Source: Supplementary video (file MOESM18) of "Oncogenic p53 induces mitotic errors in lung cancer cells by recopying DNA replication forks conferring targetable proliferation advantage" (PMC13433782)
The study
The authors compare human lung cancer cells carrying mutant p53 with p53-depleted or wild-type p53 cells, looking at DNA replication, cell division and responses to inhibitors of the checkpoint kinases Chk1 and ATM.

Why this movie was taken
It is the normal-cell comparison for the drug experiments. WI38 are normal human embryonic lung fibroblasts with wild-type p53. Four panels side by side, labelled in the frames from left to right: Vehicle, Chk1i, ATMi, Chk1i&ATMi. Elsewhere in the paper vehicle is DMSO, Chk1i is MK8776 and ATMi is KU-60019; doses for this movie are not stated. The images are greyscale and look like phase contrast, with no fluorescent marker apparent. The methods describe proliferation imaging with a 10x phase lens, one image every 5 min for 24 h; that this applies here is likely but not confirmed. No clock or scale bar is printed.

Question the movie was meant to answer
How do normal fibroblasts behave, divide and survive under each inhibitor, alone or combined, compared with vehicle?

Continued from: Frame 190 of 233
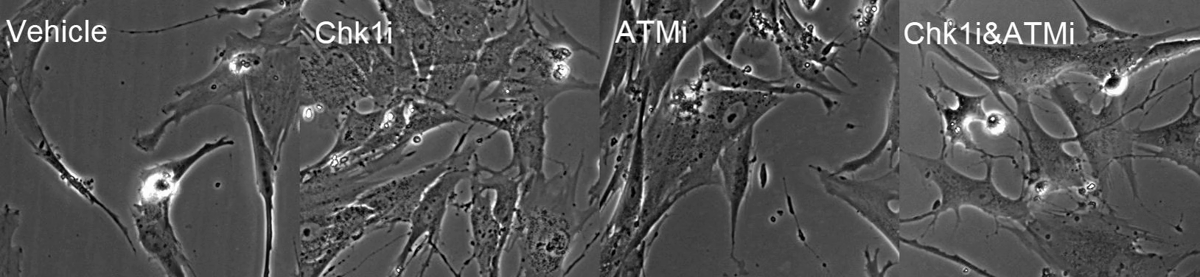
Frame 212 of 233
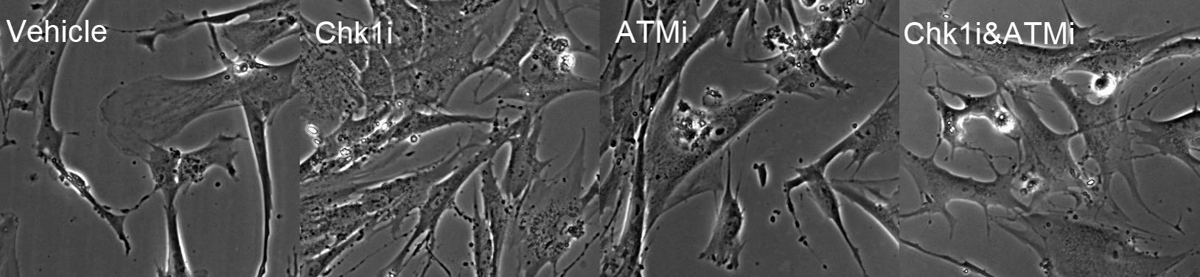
The vehicle fibroblast that had rounded and furrowed readheres. Its bright body flattens by frames 192-194, a nucleus-like ring shows at frames 194-197, and new processes push out by frames 195-198. From frames 200-202 a bright seam divides the mass, and by frames 206-208 four bodies are distinguishable: one with an upward process, a granular one with a long arm, and two elongated cells below. Fewer cells had been apparent there before the rounding, which supports a completed division, although a neighbour entering from below could supply the extra body. By frames 209-212 the lower ones move off, leaving two granular bodies side by side.

Above, the upper fibroblast's ragged process becomes a broad lamella whose fine striations, clear by frames 205-212, are probably actin stress fibres forming as adhesions mature. The left fibroblast links to the lower pair by frames 208-212.

Under ATMi, the broad cell parts from the cluster at its upper right, the spindle below crawls free of the sheet, and fibroblasts entering from the right extend branched arms; motility therefore persists late in the movie. Chk1i cells rearrange without clear division. The combination's bright bodies remain undivided among spread, living-looking fibroblasts.

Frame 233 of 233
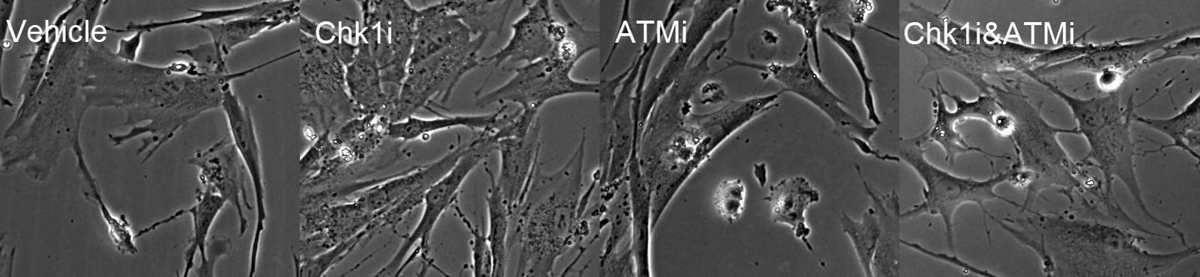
A fibroblast divides under ATM inhibition. The spindle in the gap is still elongated at frame 221, lemon-shaped by 223 and a sphere by 224, tethered by one thinning strand. At frame 227 it lengthens with dark material at each end, and at 228 a deep furrow makes it a figure-of-eight with two equal lobes. It then flattens, blebbing at its margins, and by 233 two dark masses, probably nuclei, lie side by side. Sphere to two lobes takes about four frames, like the other quick ATMi cells and the vehicle and Chk1i divisions, so the earlier 20-frame arrest looks cell-specific rather than a general ATMi effect. The two halves stay pressed together at 233, so furrow regression into one binucleate cell cannot be excluded.

Beside it, the branched fibroblast recoils at frames 219-224 into a ruffled, separate body that stays spread and never becomes a bright sphere, so neither mitosis nor death is likely.

In vehicle, the broad lamella reaches the left fibroblast. A round, bright body shows at the combination field's upper edge at 223-232, then slips out of the field, its identity unknown.

Overall, fibroblasts stay spread and motile in every condition, and single inhibitors permit division; in the combination none was seen, and its two bright bodies predate filming.

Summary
WI38 fibroblasts alternate between crawling, in which protrusion and adhesion work against myosin contraction, and dividing, when they loosen adhesions, round up, split and respread. At the probable 5-min interval, 233 frames cover about 19 h. In vehicle, one cell was a sphere by frame 4, two daughters at 8 and respread by 13-25; another probably divided at 185, and a rounding at 81-98 may have been a third. Under Chk1i, five cells formed daughters, at about frames 116, 154, 155, 165 and 172, three after a probable metaphase plate. Under ATMi, two cells split at about frames 66 and 100, and a third furrowed at 228 though its halves stayed together. A fourth stayed round from about frame 42 to 63, nearly two hours, reached anaphase at 64, blebbed, respread and parted into two bodies by 88. All the others took about four to eight frames from rounding to two bodies. The combination's fibroblasts kept rearranging without a division; its two phase-bright bodies were present from frame 1 and remained undivided to 233, so they are probably dead or dying cells. Fibroblasts in every field stayed motile, opening and closing gaps between neighbours.

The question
The movie answers this partly. Normal fibroblasts survived and moved under each inhibitor and the combination, with no wave of death (frames 1, 74, 123, 168, 233). Division is clear in vehicle (1-25), repeated under Chk1i (110-123, 143-159, 157-168, 165-179), and repeated under ATMi (61-71, 95-104, 221-233, plus the slow cell at 38-88). Timing was ordinary in all but one of these, so neither single inhibitor visibly disturbs mitosis. The combination showed no division at all, against nine likely ones under the single inhibitors. That hints at fewer mitotic entries, but one small field cannot distinguish arrest from chance. Tolerance fits intact p53 and low replication stress, although neither was measured. Starting densities differed, each field holds few cells, doses and time since drug addition are unknown, and target inhibition and DNA damage are invisible. Division rates therefore cannot be compared.

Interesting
First, the slow ATMi mitosis (frames 42-64) could reflect delayed chromosome attachment or inherited replication damage. Confidence that it was delayed is high; that ATMi caused it, low, since three other ATMi cells were quick. In RPE1 cells normal mitosis takes 30-40 min, and 60-150 min lengthens the next G1 through p53 and p21 (PMC12550545), so its daughters, with wild-type p53, might pause. Time many mitoses with H2B and tubulin reporters, and follow p21 in the daughters.

Second, fibroblasts recoiled without mitosis and survived: a vehicle cell became granular and ruffled at 68-69, and an ATMi cell did so at 219-224. This may be adhesion failure followed by actomyosin recoil; partial adhesion loss can round interphase cells (PMC10165398). Confidence is moderate. Image paxillin and a nuclear marker, and inhibit ROCK or myosin II.

Third, daughters respread along the mother's retraction fibres (vehicle 9-17, Chk1i 155-159), a shape memory known from other cells (PMC7614879). Confidence in the alignment is fairly good; in retained adhesions as its cause here, moderate. Cut the fibres by laser or block β1 integrin during mitosis, then measure daughter direction.

